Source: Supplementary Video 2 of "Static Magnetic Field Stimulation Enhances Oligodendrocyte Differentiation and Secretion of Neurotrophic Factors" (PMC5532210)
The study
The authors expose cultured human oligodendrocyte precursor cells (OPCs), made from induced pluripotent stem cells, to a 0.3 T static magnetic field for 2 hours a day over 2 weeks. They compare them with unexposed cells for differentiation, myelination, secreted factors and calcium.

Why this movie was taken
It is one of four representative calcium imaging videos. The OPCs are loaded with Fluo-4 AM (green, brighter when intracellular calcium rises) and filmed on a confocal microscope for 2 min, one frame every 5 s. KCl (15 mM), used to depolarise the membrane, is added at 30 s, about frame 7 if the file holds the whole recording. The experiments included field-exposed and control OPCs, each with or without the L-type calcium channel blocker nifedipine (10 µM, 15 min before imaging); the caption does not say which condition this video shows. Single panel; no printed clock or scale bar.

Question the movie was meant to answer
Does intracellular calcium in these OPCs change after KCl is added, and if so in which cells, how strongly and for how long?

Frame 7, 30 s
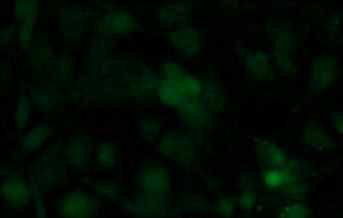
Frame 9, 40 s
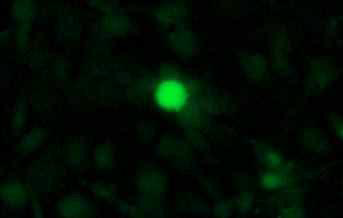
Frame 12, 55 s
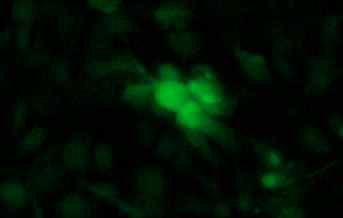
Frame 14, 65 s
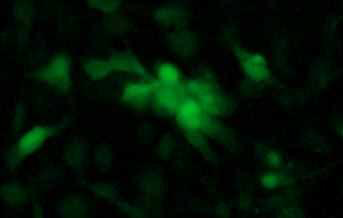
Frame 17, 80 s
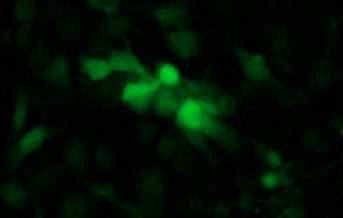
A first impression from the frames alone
Cells join one after another from a single first responder, instead of rising together as a bath depolarisation should make them. Seen: one central soma is very bright at 40 s, its lower-right neighbour clearly rises by 50 s, the rest of the cluster by 55-60 s, and outlying cells at 55-80 s. Established: raised bath potassium depolarises close neighbours almost together, and glia can relay calcium waves through ATP or gap junctions. Inference: the assay here may mostly report cell-to-cell relay set off by one cell, not each OPC's own voltage-gated calcium entry. That matters because field-average Fluo-4 would then depend on whether a trigger cell happened to be in view. Uneven KCl mixing and differing channel thresholds remain possible.

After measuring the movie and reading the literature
Calcium rises cell by cell after potassium
In one movie of cultured oligodendrocyte precursor cells given potassium, 13 responding cells raised their calcium one after another over about 30 seconds rather than together, but the movie cannot show whether cells passed on a signal or each reacted in its own time to potassium or to a jolt to the dish.

The tests that would decide the cause (vehicle addition, fast perfused KCl, ATP-receptor and gap-junction block) cannot be run on these files, and one test that could be run went against a relay: plain left-right position orders the cells as well as distance from the supposed trigger.

What is seen is a stagger. Bath potassium is expected to depolarise neighbours nearly together, yet in this field 13 measured responders start between 36 and 66 s. A central soma leads, its lower-right neighbour follows about 10 s later, then the cluster and outlying cells. Ten of the eleven interior responders rise 4-11 fold, with no saturation or repeated frames.

The single first responder is not confirmed. Two weaker cells at the top edge start in the same frame. Among ten followers onset tracks distance from the central soma (rho 0.87 at 20% of peak; 0.67 at 50%; 0.40, not significant, at 10%). Adding the edge cells gives 0.51 (p 0.048) and 0.34 (p 0.14). Left-right position gives -0.84 and -0.85. A nearest-active-cell test passes at one of three criteria.

The other movies narrow the claim. In Video 1, seven of seven responding regions start within about one frame, so the assay as a whole does not show a relay. Videos 3 and 4, nifedipine by elimination, have no ordered responders. The pattern is seen in one of four movies. Only the main movie has a 3 px field jump, in the same interval as the first responses, and handling can release ATP from cultured cells.

I therefore favour cells answering potassium in their own time, through uneven arrival and differing cells (about 45%); the culture is only about 60% O4-positive (Fig 2b). Relay remains possible (about 35%): touching cells lag by 10-17 s and order near the centre is stable to leaving out any cell. A mechanical trigger is about 15%. Each rests on inference.

The paper reports peak amplitudes and, in the passages searched, nothing on order or spread. Fig 5a appears to crop this movie's left side, excluding the central soma, and its '60s' and '90s' panels look like 65-70 s and 75-80 s. The nearest work opened, astrocyte waves, is several times faster and mechanically evoked. What is left as new is one staggered field in human OPC culture, useful mainly as a caution when averaging cells from one field.

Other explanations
1) Cell-to-cell relay (ATP, released K+ or junctions) from the early cells (about 35%). FOR: rho 0.87 with distance in 10 followers, stable to leaving any one out; 0.83 with distance to the nearest of the 3 early sites (p 0.002; 0.60, p 0.04 at 50%); 10-17 s lags between touching cells; synchronous start in Video 1. AGAINST: n = 12 gives p 0.048 and 0.14; cluster alone p 0.09; chain statistic significant at only one of three criteria; weak pairwise relation (rho 0.27, 0.14); best-fitting origin is 50-80 px below the central soma, not at it; 8 of 9 other measured spots stay silent. Effective rates 0.8-3.5 um/s (0.58 um/px estimated by eye) are below the 9-23 um/s of astrocyte waves.
2) Mechanical jolt during addition as the main trigger (about 15%). FOR: field jump in the interval of the first responses, 0.3 px or less in the other 3 movies; handling releases ATP from many cultured cells. AGAINST: Video 1 responds without a jump; the first cell ends at 0.71 of baseline, no more dye loss than silent cells at about 0.5-0.7, so no sign of rupture.
3) Glare, focus, alignment or spontaneous activity as the whole effect (about 5%). Glare is 6-8% of the first cell's rise at two neighbours and was subtracted; responders 60-150 px away are separate bodies; no events in frames 1-8. Edge-cell steps at frame 9 could partly reflect the jump, but they keep rising to frames 12-14.

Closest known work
Nearest opened: PMC5640625 (passages): mechanically triggered astrocyte waves, persistent near the trigger (22.6 um/s, gap junctions), transient further out (9.3 um/s, ATP). Same: nearby plateaus, distant transients, gaps. Differs: astrocytes, deliberate mechanical trigger, several-fold faster, blockers used; here one near cell (right lobe) and the first cell are transient.
PMC5610203 (passages): review that handling and medium change release ATP from cultured cells.
PMC12205228 (passages): mouse OPCs respond to 50 mM KCl and to ATP; passages read give amplitudes, not spatial order.
PMC5968115 (passages): caffeine-evoked plateau and oscillatory calcium in OPCs.
PMC7711227 (passages): review of KCl depolarisation; population averages hide cell-specific responses.
Not opened, openings only: PMC5553643 microglial waves by ATP/ADP; PMC4861979 blast-induced waves in human CNS cultures.
Left as new: only the staggered order after KCl in one field of human iPSC-derived OPC culture. Nothing equivalent turned up in nine searches of the open-access subset.

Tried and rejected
Single epicentre: rejected, 3 of 13 cells start together. Whole effect as glare: rejected after subtraction. Repeated frames and saturation: none. Rupture of the first cell: no excess dye loss. Focus step at frame 9: fine-detail measure drifts gradually after a small dip. Relay as leading explanation: withdrawn after left-right position alone ordered the followers as well as distance did. Origins at the two edge cells: rho 0.53 (p 0.06) and 0.02 at 20%; 0.22 and -0.31 at 50%, so neither organises the order. The outliers-alone test (n = 4, rho 1.0, p 0.04) is too small to lean on.

